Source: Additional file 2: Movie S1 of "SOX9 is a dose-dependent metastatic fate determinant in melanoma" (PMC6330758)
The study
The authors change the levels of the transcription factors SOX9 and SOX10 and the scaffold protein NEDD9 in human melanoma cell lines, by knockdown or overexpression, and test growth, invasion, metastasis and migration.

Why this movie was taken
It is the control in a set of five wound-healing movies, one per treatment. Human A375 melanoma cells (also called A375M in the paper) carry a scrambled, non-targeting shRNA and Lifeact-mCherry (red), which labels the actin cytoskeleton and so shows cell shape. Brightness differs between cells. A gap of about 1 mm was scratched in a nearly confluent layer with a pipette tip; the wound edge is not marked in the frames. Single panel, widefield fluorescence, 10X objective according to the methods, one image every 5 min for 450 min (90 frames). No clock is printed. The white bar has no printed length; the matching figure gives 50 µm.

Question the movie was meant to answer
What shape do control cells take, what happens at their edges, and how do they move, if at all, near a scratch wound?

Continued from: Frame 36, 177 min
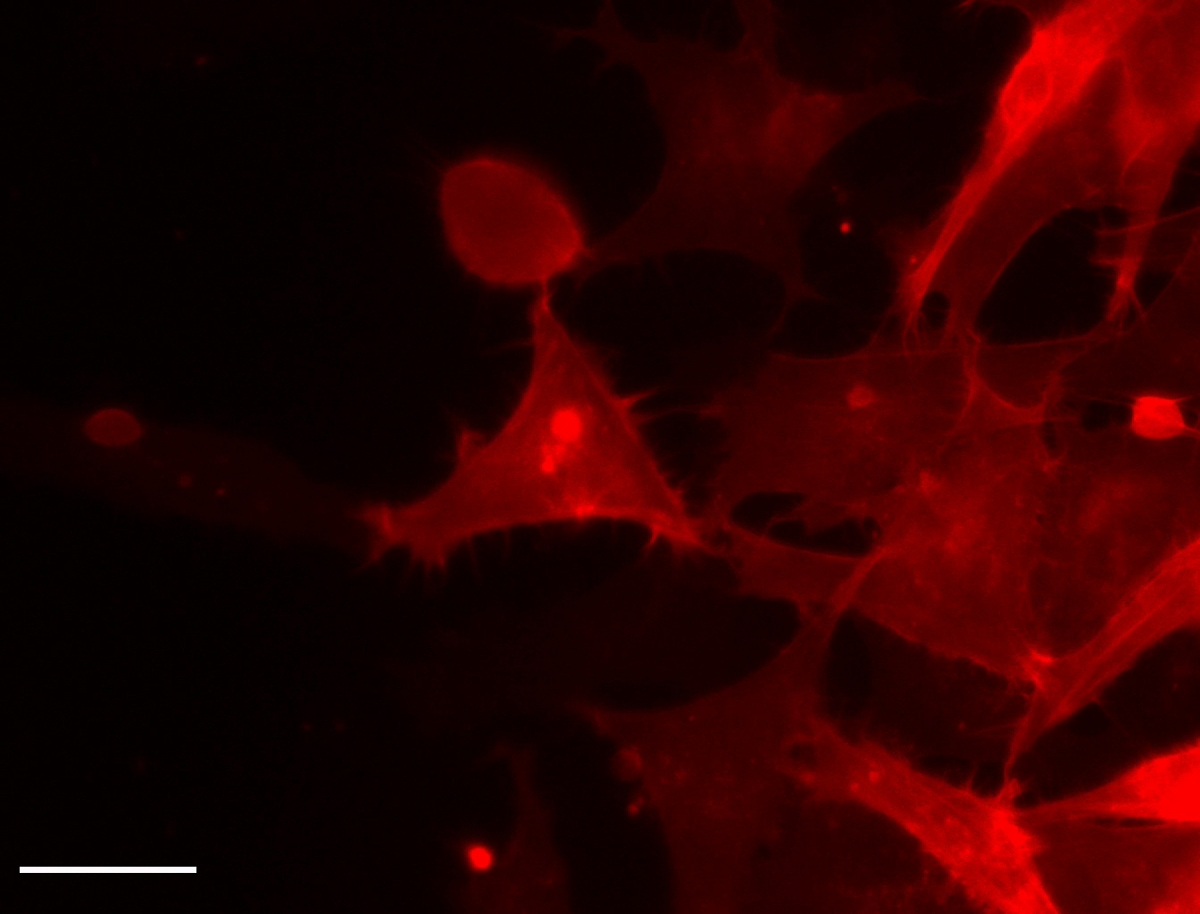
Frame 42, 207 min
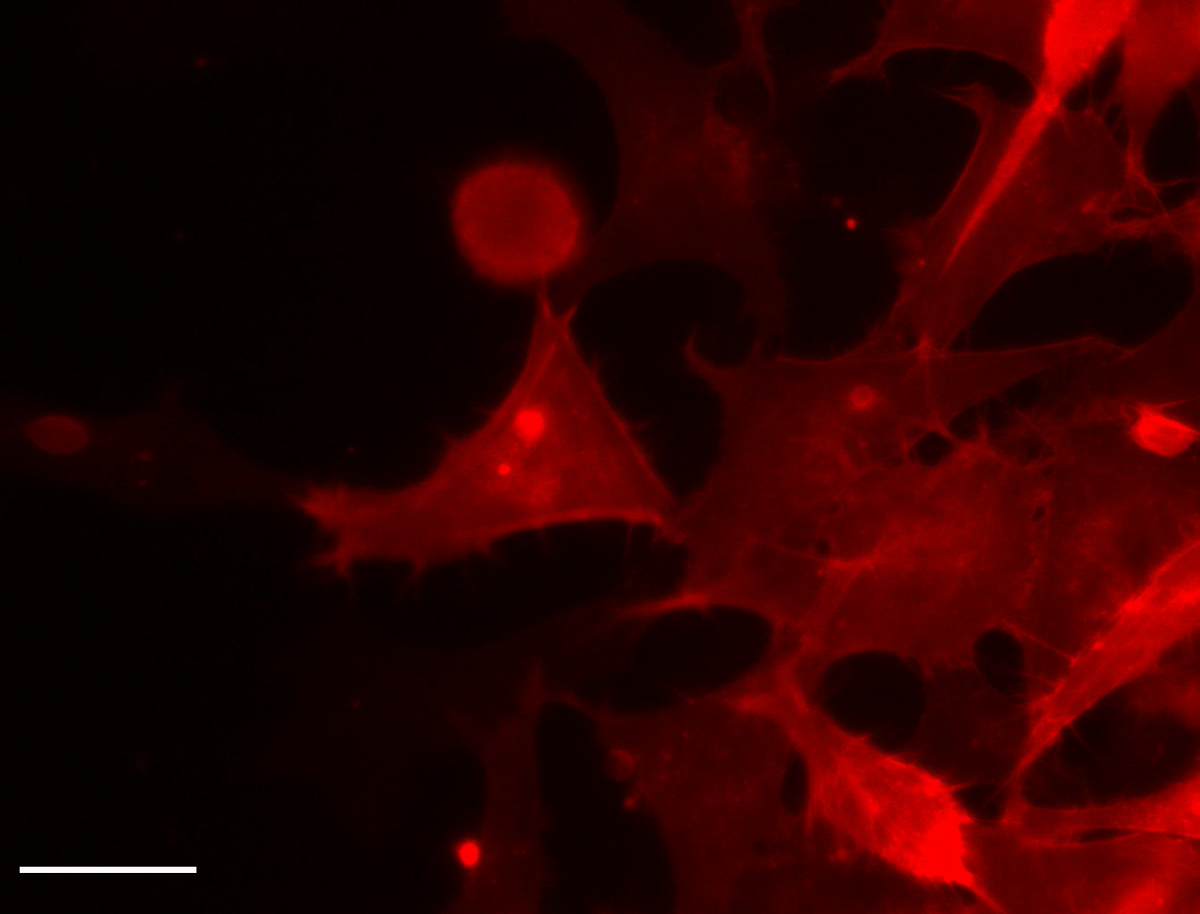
The rounded cell above the brightest margin cell stays round: the oval becomes a smooth circle about 36 µm across, still touching its neighbours by fine strands. It has neither re-spread nor divided in the 45 min since its front let go, unlike the cell that contracted at 51 min and soon flattened. This makes mitotic rounding more likely, though a lasting loss of adhesion remains possible.

The brightest margin cell keeps crawling: its gap-facing front advances about 18 µm and its bright internal body about 11 µm, so protrusion is outrunning the body. The faint process's particles also move about 16 µm gapward. Below them, the dim, thin cell gains about 37 µm behind a broad, fan-shaped edge, probably a lamellipodium.

Deeper in the layer, the broad sheet and the stress-fibre-bearing cell part from about 187-192 min. Thin strands, probably retraction fibres, span the opening between them, and small holes appear along the sheet's upper border by 202 min. Contacts here therefore seem weak enough to yield to pulling. The tapered cell that first crawled along the layer, now strongly labelled beside the sheet, extends a gapward tip, then shortens from behind as its rear releases by 207 min.

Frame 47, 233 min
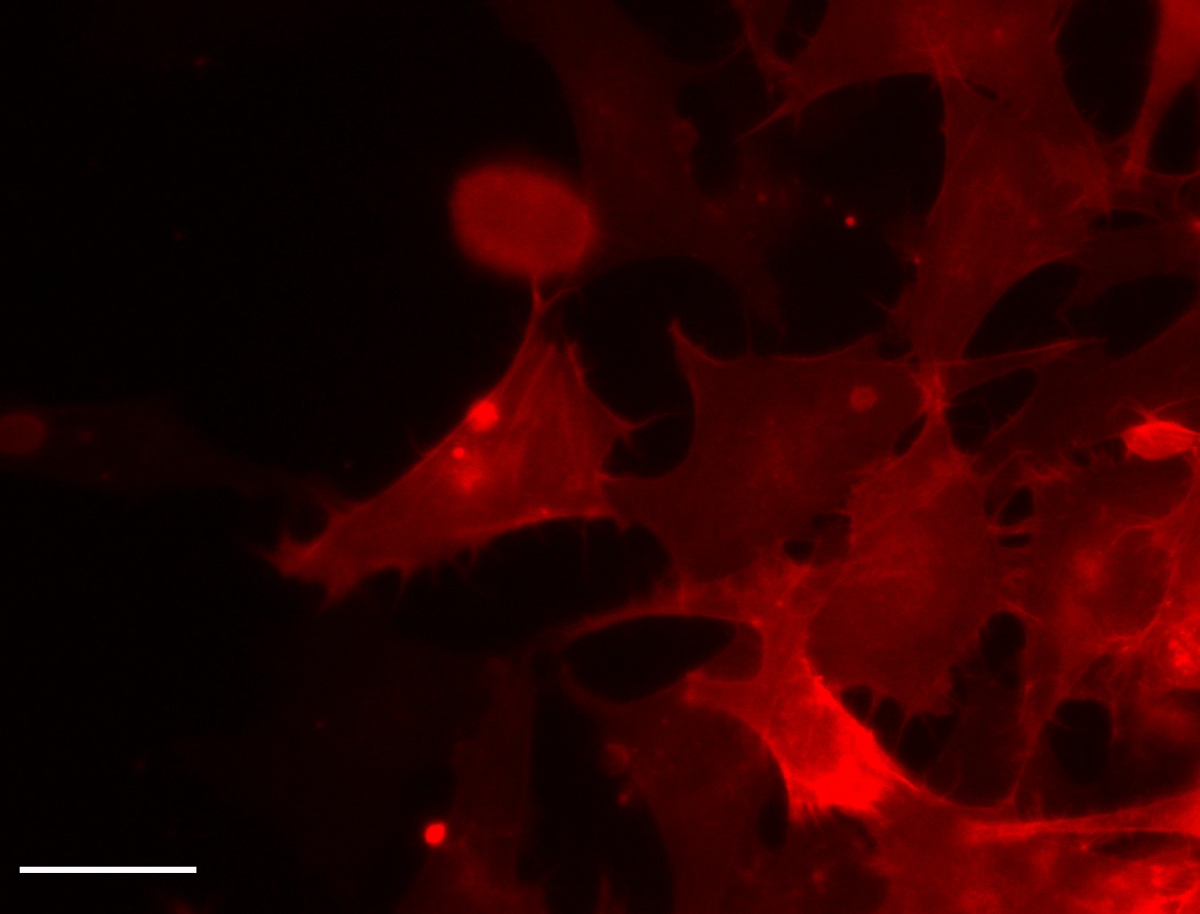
The rounded cell above the brightest margin cell begins to change after about 70 min round: by 233 min it is an oval about 44 by 33 µm. Elongation would fit anaphase and strengthens the mitotic reading, but there is no furrow yet, and the shape alone could also reflect renewed attachment.

The brightest margin cell now translocates as a whole: its front advances about 12 µm, its bright internal body about 13 µm and its deeper rear corner about 17 µm, leaving spikes that are probably retraction fibres. The rear is catching up with the front. The dim, thin cell's fan-shaped front gains another 25 µm or so.

Rear release comes in two tempos. The stress-fibre-bearing cell's tapered tail recoils about 40 µm in 5 min, then 18 µm in the next, gathering into an actin-rich knot. The cell that turned along the layer at 121 min instead withdraws its long tail steadily, about 60 µm in 15 min to 222 min, uncovering the flat neighbour it lay across. The broad sheet spreads spiky projections toward the strongly labelled cell while thin strands bridge widening gaps along its deeper border. That strongly labelled cell moves about 20 µm gapward.

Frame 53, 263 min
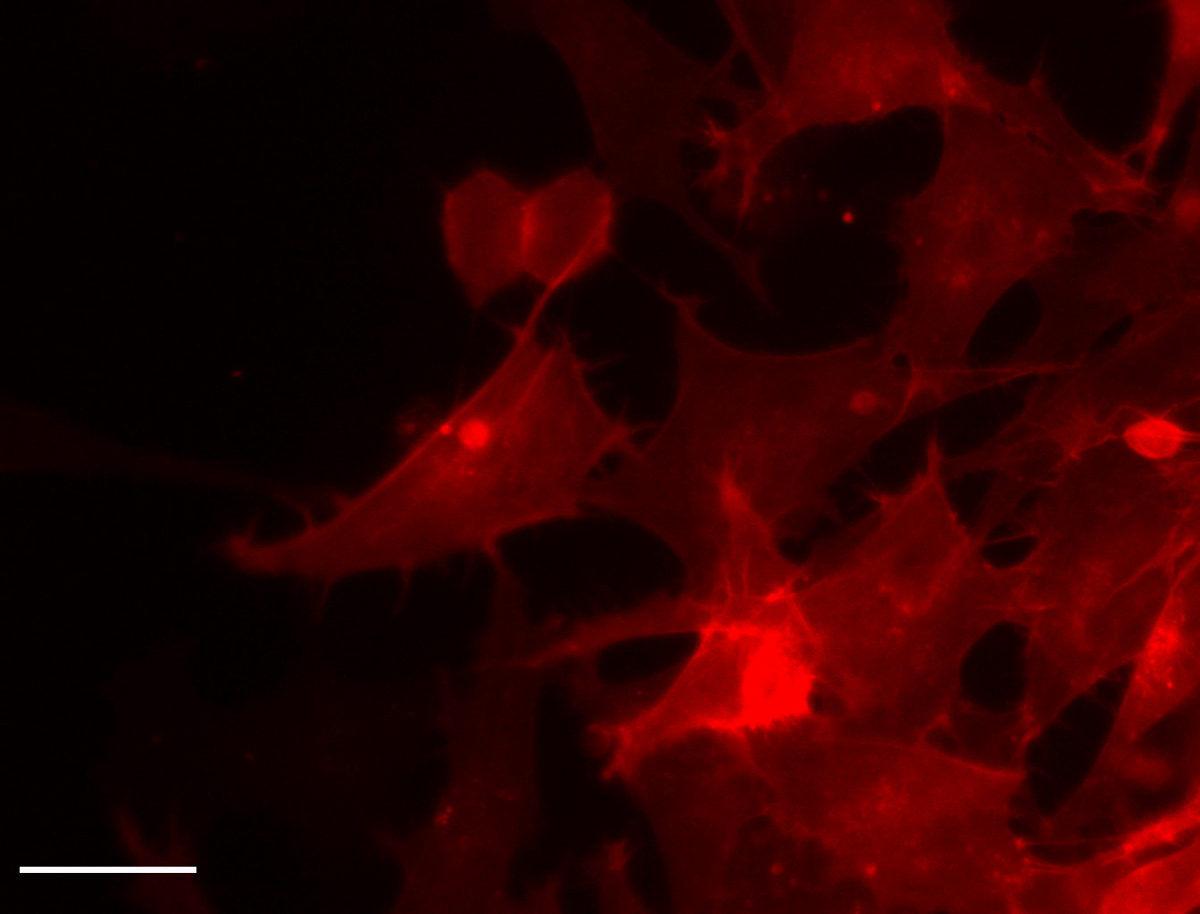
The rounded cell above the brightest margin cell divides, settling the mitotic question in favour of rounding for division. Its oval at 233 min is already two lobes by 238 min, so furrow ingression took no more than about 5 min after roughly 70 min round. An actin-rich line marks the interface from 243 min, probably cortical actin from the contractile furrow and then the daughters' contact. The daughters stay together but grow angular by 263 min, suggesting that they are re-attaching; whether abscission is complete cannot be seen.

Migration continues around them. The brightest margin cell's front advances about 12 µm and its centre about 6 µm, while the faint process's cell carries its visible particle out of view into the gap, leaving a narrow tail. The strongly labelled cell shifts about 26 µm gapward and along the layer: its rear releases, and spiky arms extend in both directions. The neighbouring broad sheet withdraws its upper tip about 19 µm, leaving fine strands, probably retraction fibres.

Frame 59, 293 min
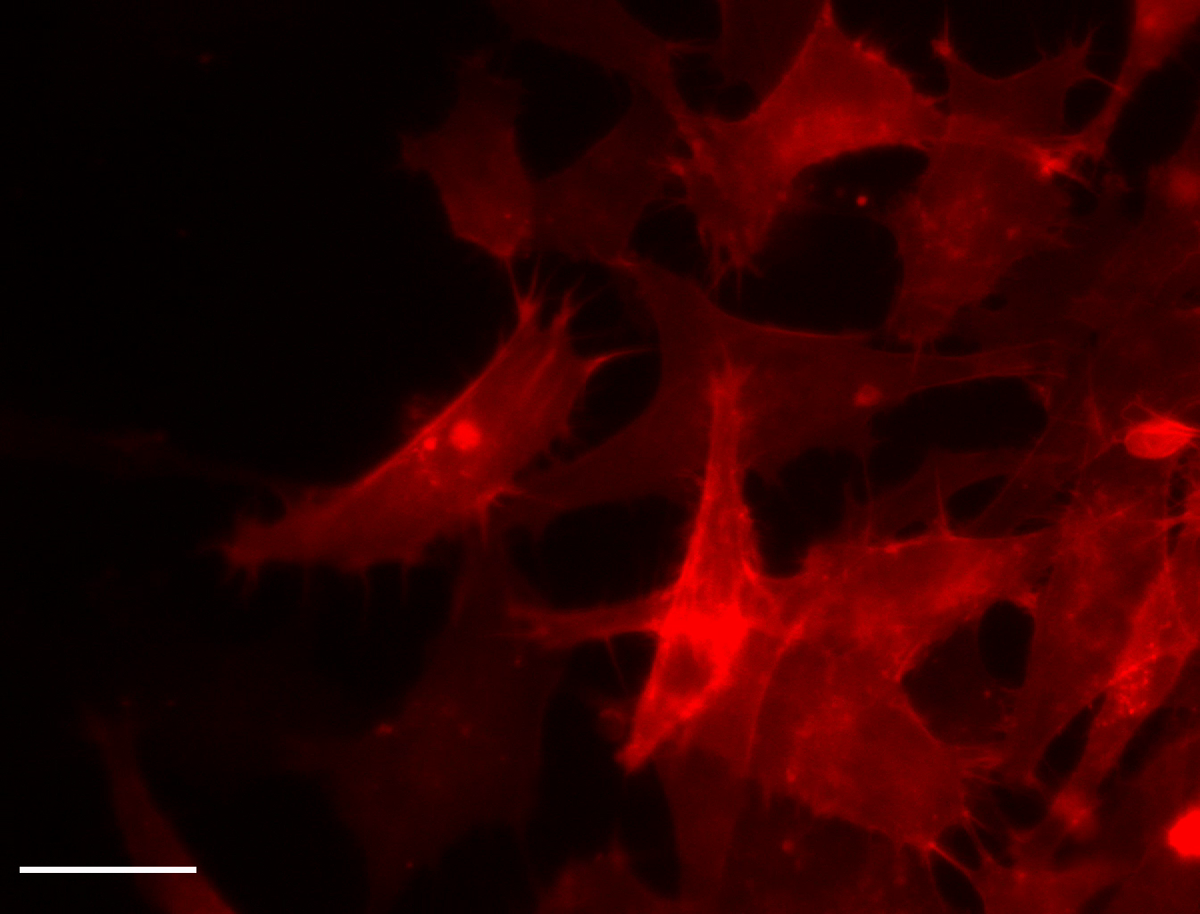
The dividing cell's daughters re-attach and spread apart, completing the return from mitotic rounding. Their actin-rich interface fades as they dim, probably from thinning, at about 273-278 min. A cleft then opens between arms pointing away from each other, and by 293 min the gap-side daughter has reached about 30 µm along the margin and sent a spiky edge into open space. They still touch at their bases, so abscission remains unresolved.

The strongly labelled cell repolarises along the layer: its upper arm grows about 25 µm by 278 min, then slows, while the body's rear edge shifts roughly 20 µm gapward and its lower tip hardly moves. Lengthwise actin bundles in the new arm suggest that it is gripping and pulling.

The brightest margin cell pauses at its front but draws in its deeper side, becoming spindle-shaped. The broad sheet's upper point recoils about 20 µm within 5 min, leaving a thread, another abrupt release.

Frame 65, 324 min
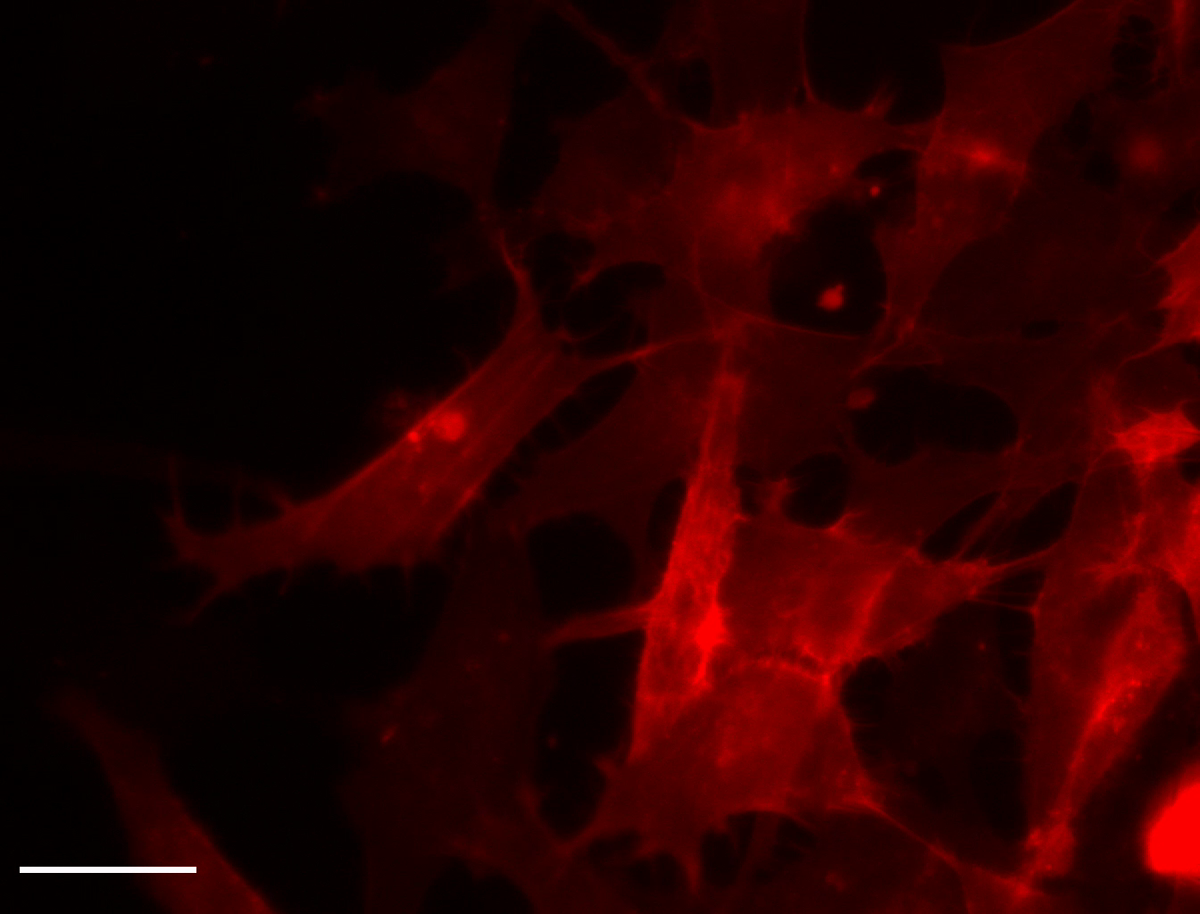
The broad sheet and a lower cell that has spread up against it now pull apart, showing that they overlapped. A notch forms on their deeper side by 313 min, and by 324 min an actin-rich seam runs from it between them. The seam is probably cell-edge or contact-associated actin, and without prior rounding a fresh division is unlikely. The lower cell crawls gapward: its deeper edge withdraws roughly 30 µm, leaving a long retraction strand, while its spiky opposite edge spreads past the strongly labelled cell's lower tip. That strongly labelled cell narrows into a straight spindle along its actin bundles and partly withdraws its gapward side arm.

At the margin, the gap-side daughter advances about 25 µm into open space and dims, probably by thinning, so its motility has resumed within about 85 min of furrowing. A brighter neighbour from deeper in the layer moves about 27 µm up to the dim deeper daughter and spreads across its base. The brightest margin cell ends its pause: its front forks and gains about 17 µm, but its bright internal body moves only about 5 µm, so protrusion again leads translocation.

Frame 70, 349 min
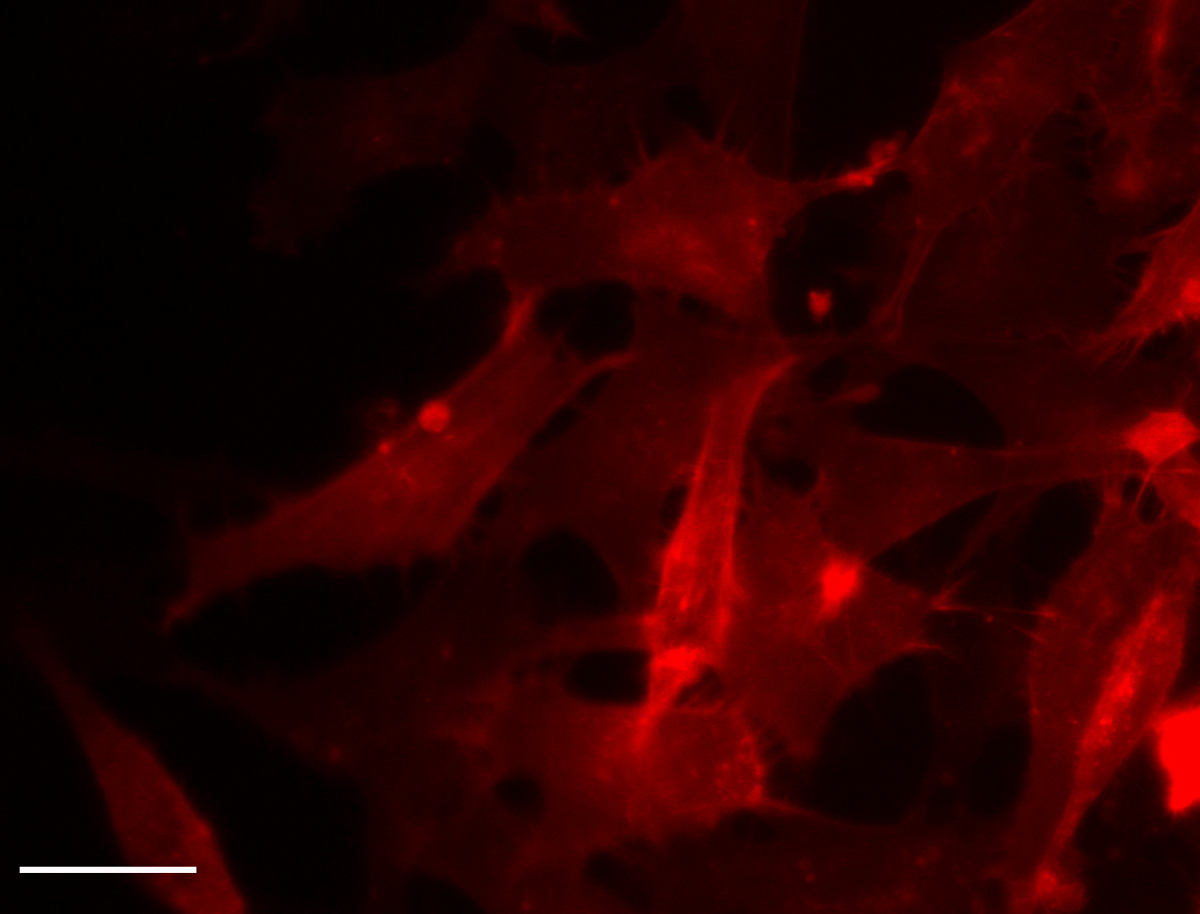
The overlapping cells keep separating, ending in the largest recoil yet. A dim cell that reaches deeper into the layer is drawn out between its far end and a straight tail anchored beside the lower crawling cell. The tail holds to 344 min; by 349 min it has snapped back about 55 µm along the layer into a bright knot, probably bunched actin and membrane after adhesions failed. Part of the seam I described at 324 min was therefore this cell's edge, which supports overlap rather than division. A spiky dim cell exposed there is probably a third member of the group. The lower cell loses its long strand and flattens gapward.

At the margin, the brighter neighbour that came up to the deeper daughter elongates gapward past it, its centre moving about 17 µm toward the gap and trailing an actin-rich tether. The daughters themselves remain thin and dim, and the slit between them shrinks to a hole about 15 µm long as they spread. The brightest margin cell's forked front resolves to one point while its body barely moves: protrusions are tested and abandoned. The tapered cell that has entered beside the lower gap extends its tip about 23 µm into open space.

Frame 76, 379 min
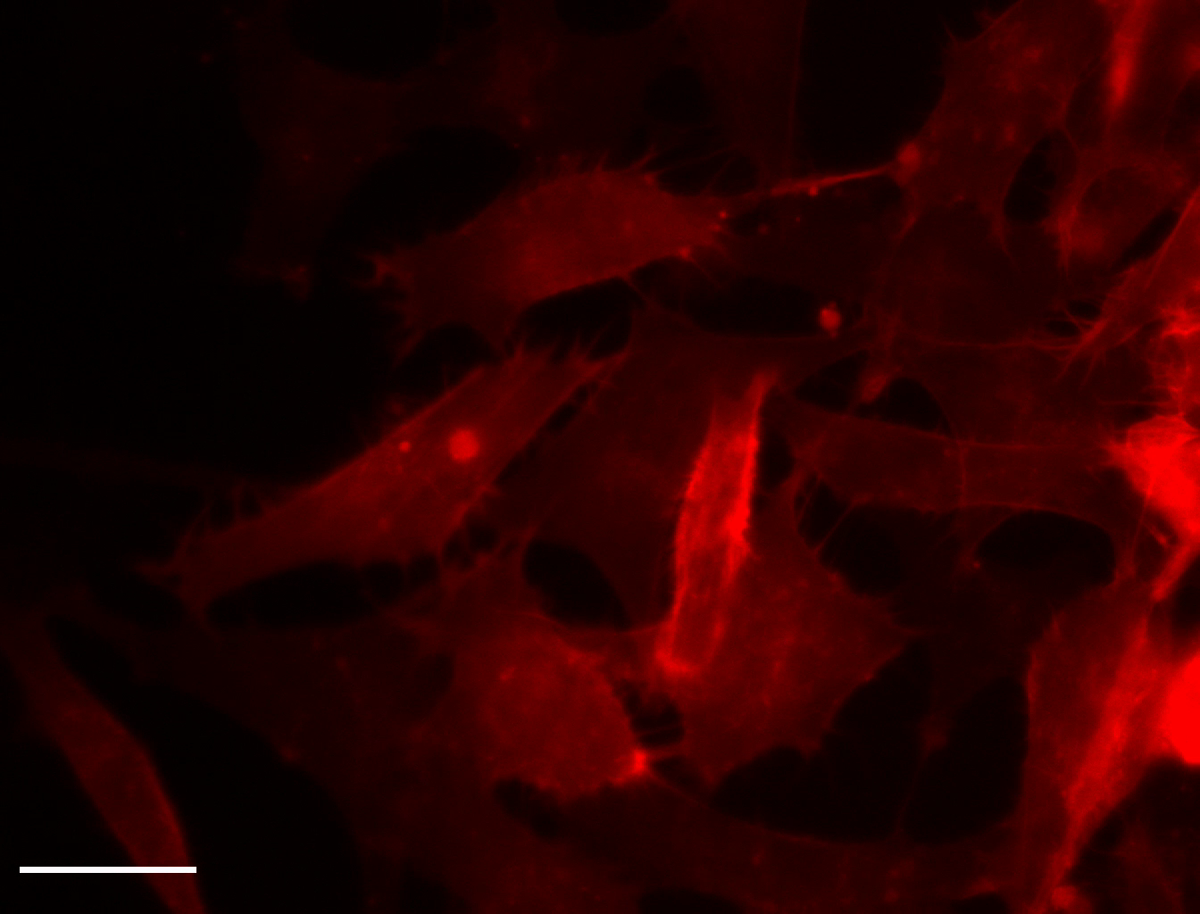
The separation that ended in the large recoil now finishes. The bright knot retracts another 17 µm or so into the dim cell by 354 min and fades by 359-364 min, consistent with bunched actin being disassembled or spread through the body. By 369 min that cell and the spiky one below touch only through fine strands across a widening gap.

The lower crawling cell draws its rear gapward about 35 µm, parting from the strongly labelled spindle. Bright actin knots form on both facing tips at 364-369 min, then pull apart, suggesting a contact contracted from both sides; the spindle shortens at both ends.

At the margin, the tethered neighbour advances: its front gains about 24 µm and its rear about 19 µm, while its clumped tether is drawn into a straight, probably tensed strand. The brightest margin cell loses its contact with this neighbour between 359 and 364 min, and that upper arm withdraws, leaving spikes. Its front turns broader and spikier, but its body again hardly moves, and its bright internal body slides about 13 µm rearward.

